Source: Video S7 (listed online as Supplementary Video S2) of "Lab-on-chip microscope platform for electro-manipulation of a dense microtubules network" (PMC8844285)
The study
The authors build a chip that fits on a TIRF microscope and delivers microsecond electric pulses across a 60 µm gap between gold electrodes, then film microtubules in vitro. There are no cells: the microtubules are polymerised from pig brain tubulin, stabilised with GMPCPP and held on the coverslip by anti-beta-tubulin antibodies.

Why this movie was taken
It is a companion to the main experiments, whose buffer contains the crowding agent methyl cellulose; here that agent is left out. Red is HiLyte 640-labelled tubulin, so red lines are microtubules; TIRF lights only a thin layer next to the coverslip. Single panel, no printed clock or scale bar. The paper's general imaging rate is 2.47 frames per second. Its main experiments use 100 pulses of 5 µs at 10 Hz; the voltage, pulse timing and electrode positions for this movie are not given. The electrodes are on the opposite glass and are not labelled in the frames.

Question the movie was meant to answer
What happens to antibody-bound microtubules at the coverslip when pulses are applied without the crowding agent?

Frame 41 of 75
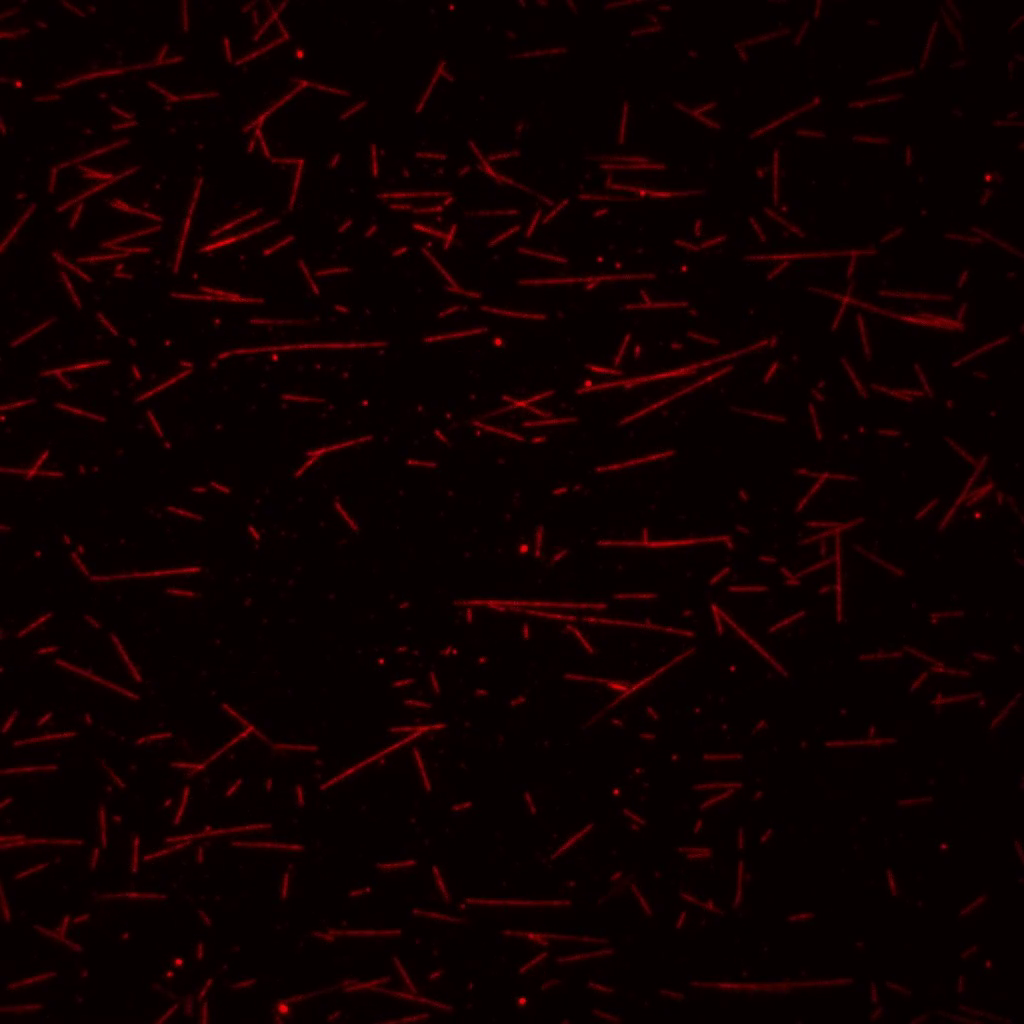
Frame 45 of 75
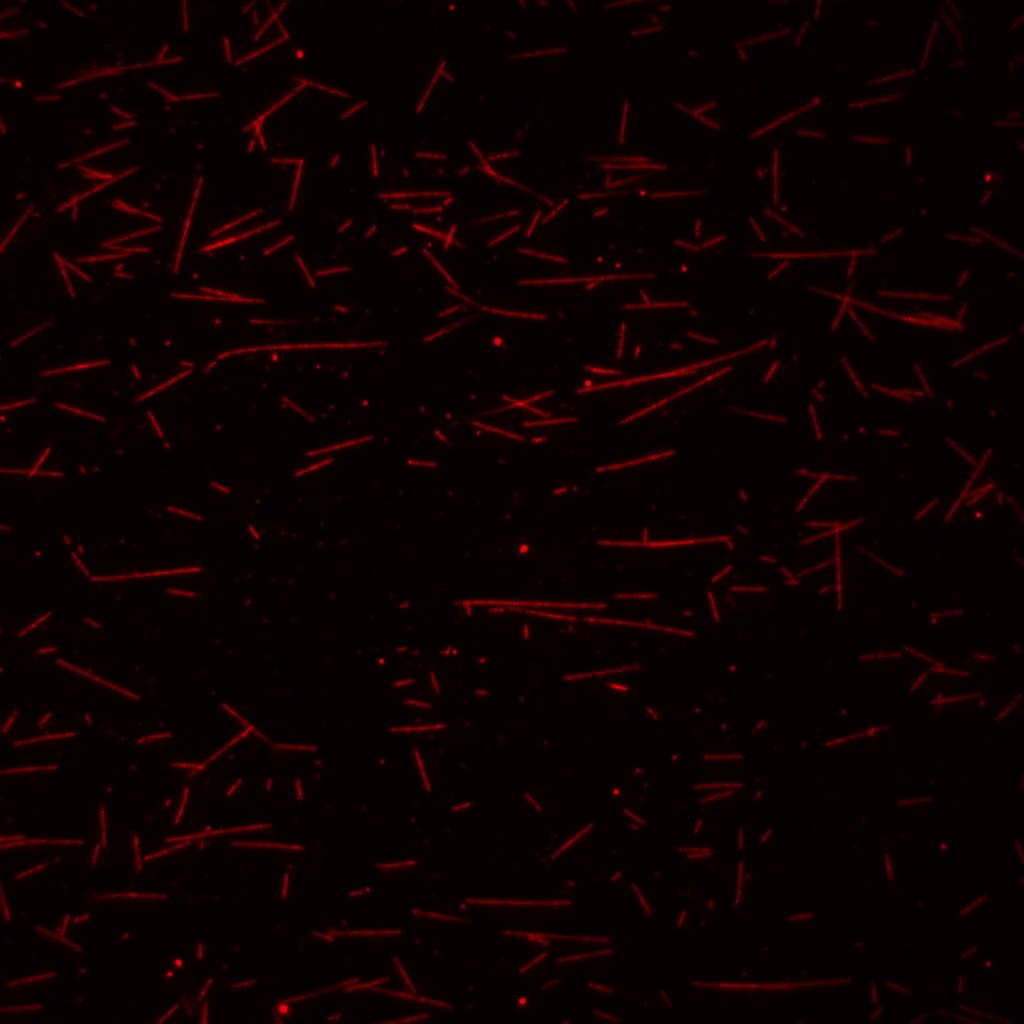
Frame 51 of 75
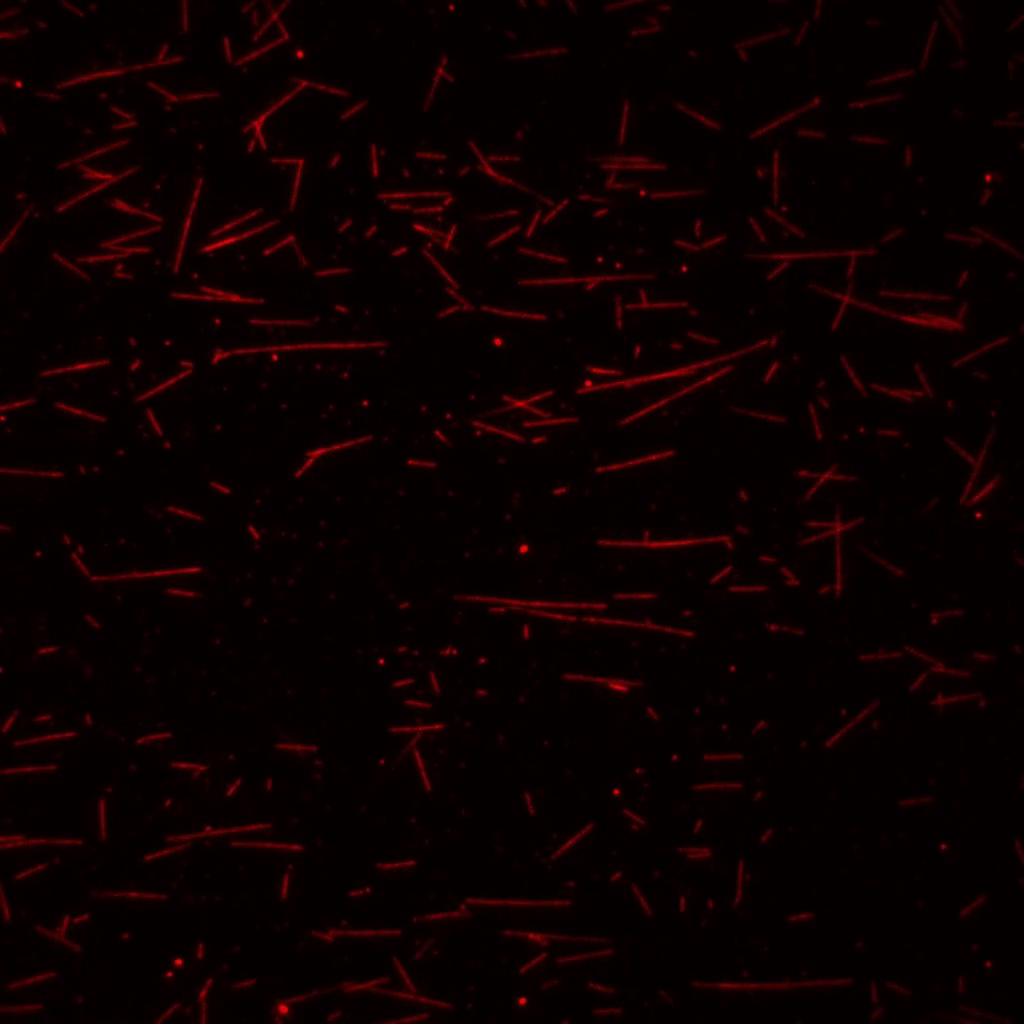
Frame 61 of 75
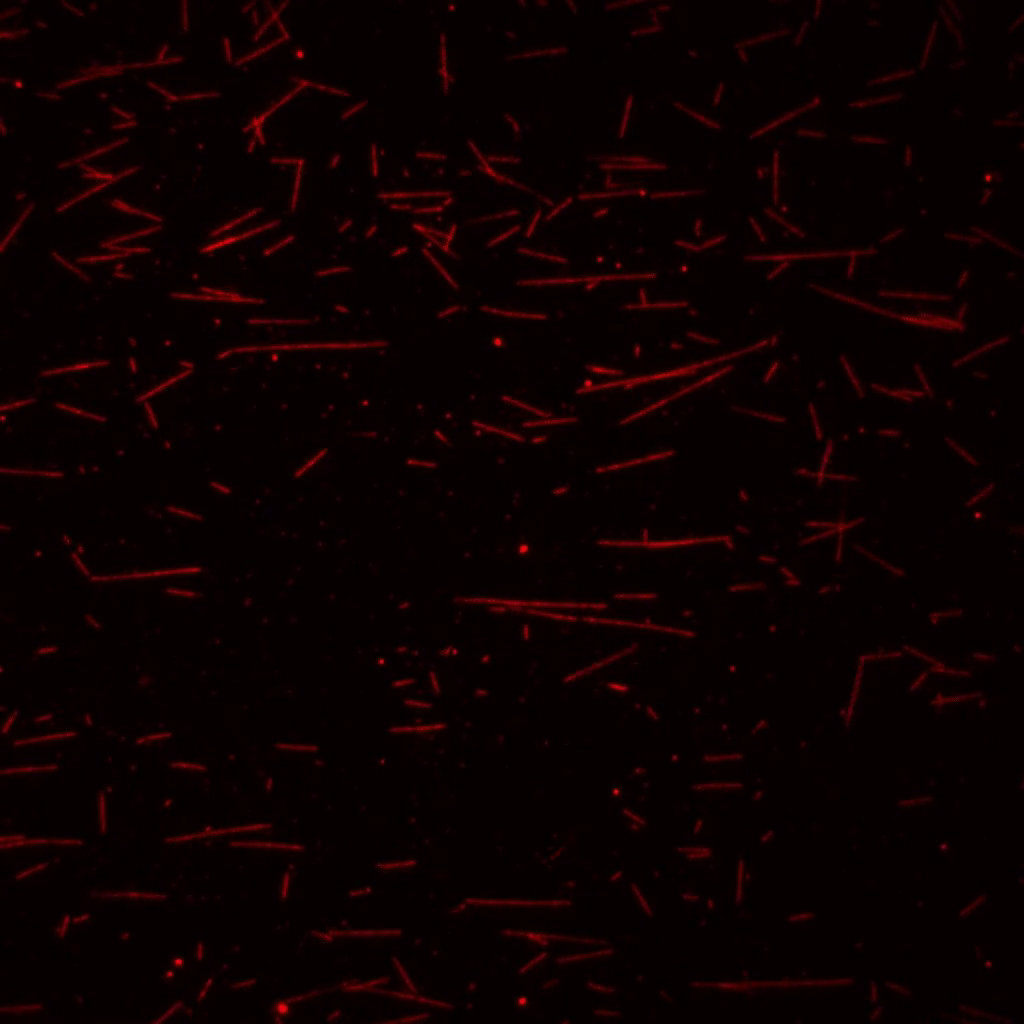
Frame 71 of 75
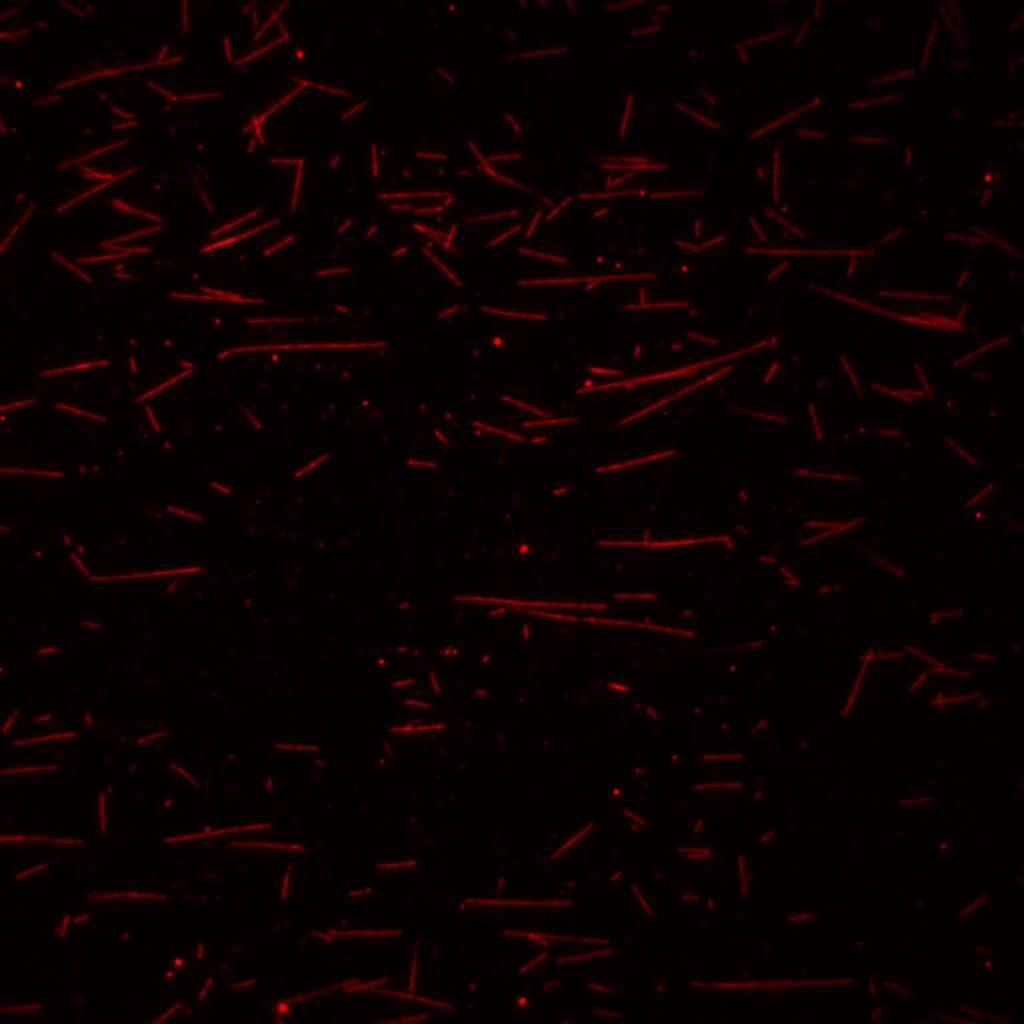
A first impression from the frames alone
Antibody-bound microtubules creep lengthwise in one shared direction while still held in the TIRF layer. Seen: from frame 41 steep filaments shift along their own axis toward the angular chain's side (about 19 of 23 shifting ones in the notes' count) and many stay lit as they move. Before frame 41 and after about frame 65 there is no such bias, and flat filaments do not drift. Established: microtubules carry net negative charge, so electrophoresis is possible, as is pulse-driven flow. Inference: creeping while lit requires antibody bonds to break and re-form, or to stretch, so the pulses may drive a ratchet-like, friction-limited glide rather than simple detachment.

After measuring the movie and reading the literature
Electric pulses slide stuck microtubules lengthwise, one way
In one movie, during a train of electric pulses, 26 of 79 microtubules that lay across the main orientation slid along their own length toward the same side (one appeared to go the other way), and 21 of those 26 could no longer be followed by the end of the train; those lying along the main orientation showed no shared direction.

Microtubules in this movie are tied to glass by antibodies and receive short electric pulses. Cause and mechanism cannot be settled here: polarity reversal, neutral beads and filming faster than the pulses are all missing. What follows separates what is seen from what is inferred.

Seen. The supplement lists 100 pulses at 10 Hz, 150 V; at the stated frame rate that is about 25 frames, and movement fills frames 41 to about 65. With a tracker that fits each filament as a line of fixed length, 26 of 79 steep filaments slid more than 3 px along their axis toward the top and one went the other way. The same filaments before the pulses gave 3 and 0; after them, 0 and 3 of 58. Flatter filaments showed no shared direction. The field was fixed to 0.1 px. Eye audit leaves about 20 clean glides and no clear reverse glide; in 17 of 20 both ends moved, so these travel and do not merely peel from behind. Starts were staggered, with pauses and runs.

'While still held' needs care. Of the 26, 21 were lost before frame 66, so the glide is usually the run-up to loss. Among filaments of 45 degrees or more, 21 of 34 that were lost slid first; among flatter ones, 3 of 31. Only three clean gliders moved 4-9 px and stayed lit to the end. Re-binding is one reading of those three; contacts that never let go is another.

Steep filaments are lost more: 41-53% of ridge pixels against 15% for flat ones, 2.1% or less before pulses. The denser companion movie shows the same trend, 25-31% at 40-120 degrees against 14-15%, but glides cannot be tracked there. Flat filaments were aligned by the injection flow and may be better attached, so field angle and attachment strength are confounded.

Inferred. The driver is most likely electrophoresis: the authors report migration to the anode and early movement of weakly attached filaments. A rough calculation puts free drift at 4-8 px per frame; the fastest steps reach that, the average is about 1, as expected if contacts drag. Flow is not excluded, and electrodes are not marked. A ratchet is not shown, since each frame pools four pulses.

The paper uses this movie only to demonstrate detachment and disappearance, and did not track filaments. Nine searches found no report of this axial creep, but microtubule electrophoresis is established, so this is a new detail of a known effect.

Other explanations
1. Detachment in progress: a mostly free filament dragged by its last contacts, no re-binding. For: 21 of 26 up-movers lost, some dim flickering fronts. Against: three that parked and stayed lit. About 60%; compatible with the electrophoretic driver, and differs only on whether bonds re-form.
2. Pulse-driven flow (electroosmosis, bubbles) instead of charge on the filament. Timing cannot separate it; no beads, no reversal. The authors report no appreciable heating but do report electrolysis bubbles. About 25%.
3. Attachment strength rather than field angle explains flat versus steep: flat filaments aligned with the injection flow may hold more antibodies. Not excluded; about 40% as a contributor to that contrast; does not explain the shared direction.
4. Drift, tracker or display artefact: registration within 0.1 px, same tracker near null before and after, both ends moved in 17 of 20. <2% for the main effect; individual tracks are affected.
5. Only the rear end peeling: fits #181 and #193 and perhaps #96, not the 17.

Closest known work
Nearest opened: PMC8844285 (source): same preparation; pulse-driven detachment, migration to the anode, and early migration of weakly attached filaments. Left as new: single-filament counts in S7 showing axial motion before loss, its one direction, the orientation contrast, and three parked filaments.
PMC11687780 (opened in passages): microtubule electrophoretic mobility -1.60 um cm/Vs in bulk; same charge sign, no surface bonds, no pulses.
PMC1876522 (van den Heuvel 2007, electrophoresis of individual microtubules in microchannels; NOT opened, seen in a reference list): free microtubules; from memory reports orientation-dependent velocity; a lead only, and it could make the directional part less new.
Stracke 2002 (no PMC id seen, not opened, listed): single microtubules migrating in electric fields.
PMC5992172 (not opened, abstract): kinesin-14 tails slip along microtubules; motor driven.
Nine searches found no paper on antibody-bound microtubules gliding axially under pulses; they cover titles and abstracts in PMC only.

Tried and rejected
Connected-component tracking lost crossing filaments and gave few movers (4 both ends up, 1 both down, of 24 steep; medians near zero); replaced by fixed-length line tracking. A first run of that code returned nothing and was rerun in smaller pieces. Appearance-versus-disappearance direction agrees for S7 (up/down 1.9-2.8 in pulses, 1.05 in frames 25-38, 0.89 after), but it also shows a leftward component in frames 41-58 (right/left 0.39-0.57) and an unexplained upward value of 1.86 in frames 1-15; the largest change there is one bright spot near x=132, y=894. In S6 it is biased to the right both before (3.48) and in early pulses (3.1-3.2), so it was not used. No field-angle fit was done. Leading/trailing brightness was inconclusive. #174 went dark near frame 63 and a filament lit again at the same place; not interpreted.

